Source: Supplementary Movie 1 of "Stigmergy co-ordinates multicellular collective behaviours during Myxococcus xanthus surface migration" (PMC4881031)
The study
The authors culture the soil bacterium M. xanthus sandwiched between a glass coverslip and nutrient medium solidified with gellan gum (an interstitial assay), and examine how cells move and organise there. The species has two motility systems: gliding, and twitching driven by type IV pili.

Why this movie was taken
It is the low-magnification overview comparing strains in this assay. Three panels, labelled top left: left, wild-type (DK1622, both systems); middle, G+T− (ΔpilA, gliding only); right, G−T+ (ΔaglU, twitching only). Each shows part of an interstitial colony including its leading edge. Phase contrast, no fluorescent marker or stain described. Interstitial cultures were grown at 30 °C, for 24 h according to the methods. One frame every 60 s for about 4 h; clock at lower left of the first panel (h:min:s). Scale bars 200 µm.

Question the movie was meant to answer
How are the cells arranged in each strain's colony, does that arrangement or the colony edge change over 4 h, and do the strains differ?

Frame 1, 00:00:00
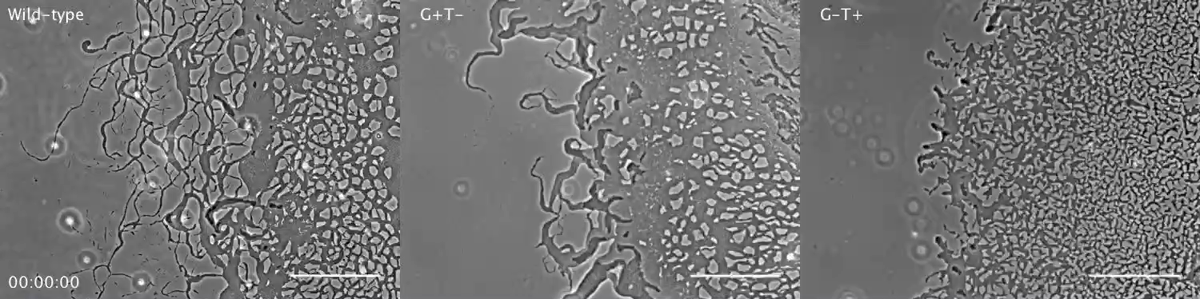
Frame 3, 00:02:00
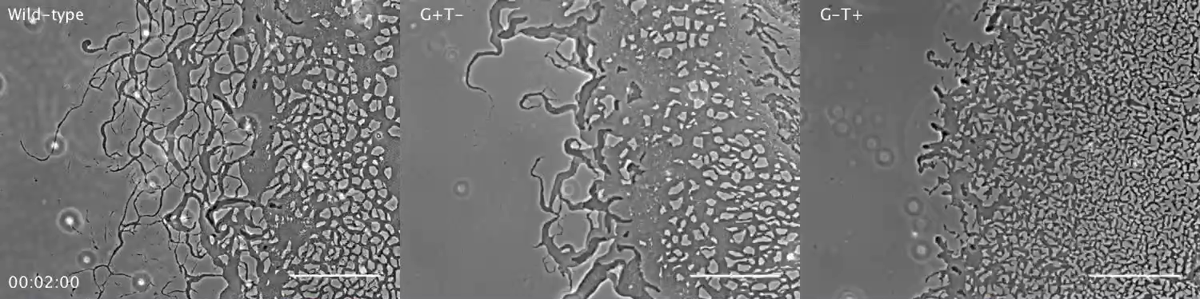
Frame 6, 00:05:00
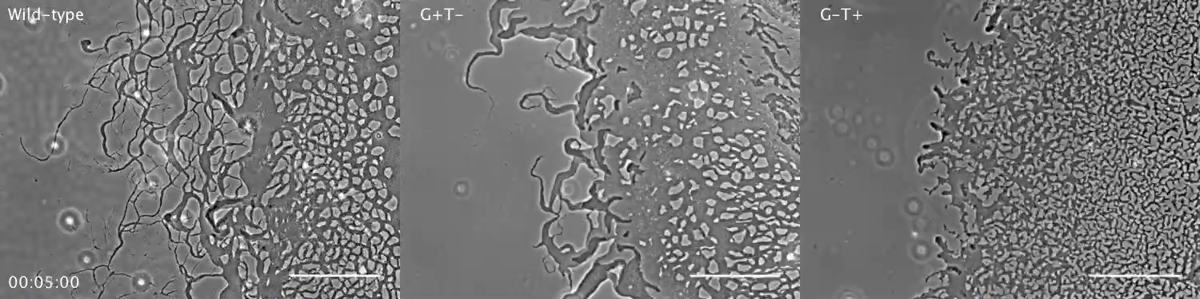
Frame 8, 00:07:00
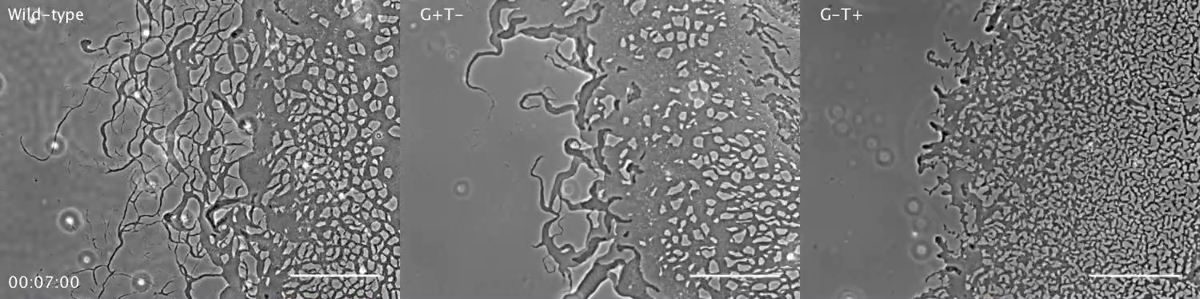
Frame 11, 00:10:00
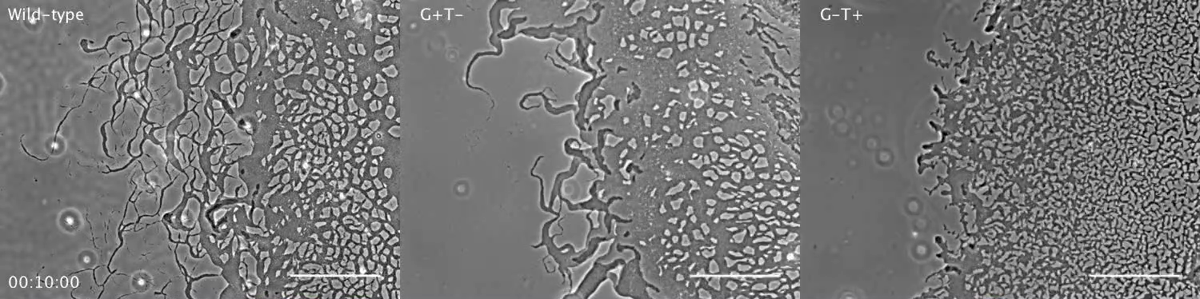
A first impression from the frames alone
All three strains show the same order of zones: protrusions, nearly closed sheet, then perforated mesh. Seen: wild-type and gliding-only colonies have trails, then a confluent band with few gaps, then islands. Twitching-only cells have blunt protrusions, a more closed zone with scattered slits, then fine mesh. Cell cover therefore does not rise steadily inward: the sheet lies in front of a more open network. Inference: because the order survives loss of either engine, it may be set by something shared, such as local density, nutrient or oxygen gradient, matrix maturation or the fluid film, while the engine sets only the spacing and shape.

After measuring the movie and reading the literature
Known colony zones; sheet weak without gliding
Colonies of a gliding soil bacterium show a ragged front, then a denser zone, then a perforated mesh, as the authors already labelled for all three strains, but a nearly closed sheet is clear only in the two strains that can glide.

What fixes the order of zones cannot be tested here: no strain lacks both engines, nothing shared was varied, and each strain is one field. One part of the observation also came out weaker than stated: the nearly closed sheet is not a feature of all three strains.

Myxococcus colonies squeezed between gel and glass change from the edge inward. In 3 of 3 panels a ragged front is followed by a denser zone and then a perforated mesh. Drift is at most 0.3 pixel. Gap cover measured from open ground at frame 1 falls from 0.34 to 0.18 and recovers to 0.34-0.38 in wild-type, and from 0.32 to 0.15 and then to 0.40 in gliding-only. In twitching-only it climbs almost steadily from 0.20-0.28 to about 0.4. A strict test finds a clear dip in 16 of 30, 16 of 30 and 1 of 30 row bands (bands repeated over time, not independent). The sheet is therefore patchy in the gliding strains and hardly present without gliding. What all three share is that gaps increase from the denser zone into the mesh.

The source paper reports this. Fig. 2A-C is visually the opening frame of the movie with dense region and lattice bracketed for every strain, and the text calls the twitching-only dense region small. Supplementary Fig. 1 compresses this movie in time and shows a traffic zone in front of a stable lattice in each strain.

The first reader inferred a shared cause such as oxygen, nutrient or fluid film. The authors' furrows and matrix are also shared, and so is a fall in density. Two ideas can be set aside. Mx-EPS is nearly absent from gliding-only, which still forms a lattice. The mesh is not merely the inoculated area, since gaps form within former sheet and Fig. 1A places the inoculation point elsewhere.

One detail was not found in the text or the figures viewed. In the gliding-only dense zone 27 of 48 large gaps were new after four hours and 0 of 17 old ones had closed, while in its mesh 0 of 77 were new. Wild-type speaks against a general rule: 38 of 75 were new, 21 of 55 had closed, and total gap area did not rise. Twitching-only rose slightly (22 of 86 new, 11 of 66 closed). Holes in Myxococcus layers are already discussed in PMC11754464.

The two other movies opened never reach the mesh. Conclusion: real zones, already labelled in the source; cause open; low interest.

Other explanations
1. Density or growth falling behind the front. For: gap cover rises inward in 3 of 3 panels. Against: nothing measured; cell density and growth were not resolved. About 25%. 
2. Nutrient, oxygen or fluid-film gradient (first reader). For: similar order in three strains. Against: none was varied, and a shared order does not single them out. About 20%. 
3. Cell activity alone opening holes at defects in an aligned layer. For: gliding-only gaps appear in former sheet, 27 of 48 new and 0 of 17 closed; such holes are described for M. xanthus in PMC11754464. Against: alignment not resolvable here, and net opening was not seen in wild-type. About 10%. 
These three and the furrow explanation can act together. 
4. Imaging artefact. Against: drift 0.3 px or less; the gliding-only mesh control is stable. Wild-type brightness drift is real and limits its time comparison. Under 3% for the order. 
5. Mesh only where cells were inoculated. Against: new gaps in former sheet; Fig. 1A shows the inoculation point as a separate zone. Under 3%. 
6. Order overstated by eye. Partly true: 1 of 30 twitching-only bands shows a clear dip.

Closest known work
PMC4881031 (opened): the nearest, same movie, strains, zones and order. Left as new: only the numerical profile, the weakness of the twitching-only sheet (the paper already calls it small), and gap opening in the gliding-only sheet. 
PMC5253354 (opened at passages): P. aeruginosa twitching colonies have edge rafts with a lattice behind; no dense sheet named in the passages read. 
PMC11754464 (opened at passages): -1/2 defects favour holes in M. xanthus monolayers; different setting, no colony zones in the passages read. 
PMC11752065 (opened at passages): edge shape and spread of motility mutants on gels; no zone order in the passages read. 
PMC13469578 (abstract opening only): model of spontaneous holes in animal cell monolayers.

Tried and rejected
Fixed brightness threshold: wild-type panel brightens. Flatness alone: cannot tell sheet from open ground. Column averages: the ragged edge blurs the zones; distance from open ground used instead. Loose dip test: biased toward finding dips and misplaced some; replaced by a stricter one, which lowered the support. Frame-to-frame gap tracking: median track 2-5 frames, and only about half of long tracks grew (0.49, 0.55, 0.47), so not used. Mesh-front position: gliding-only x 271 to 226 but threshold dependent; wild-type 291 to 276 and non-monotone. Net gap opening as a rule for all strains: contradicted by wild-type. Search for hole nucleation in motile bacterial layers: nothing relevant.

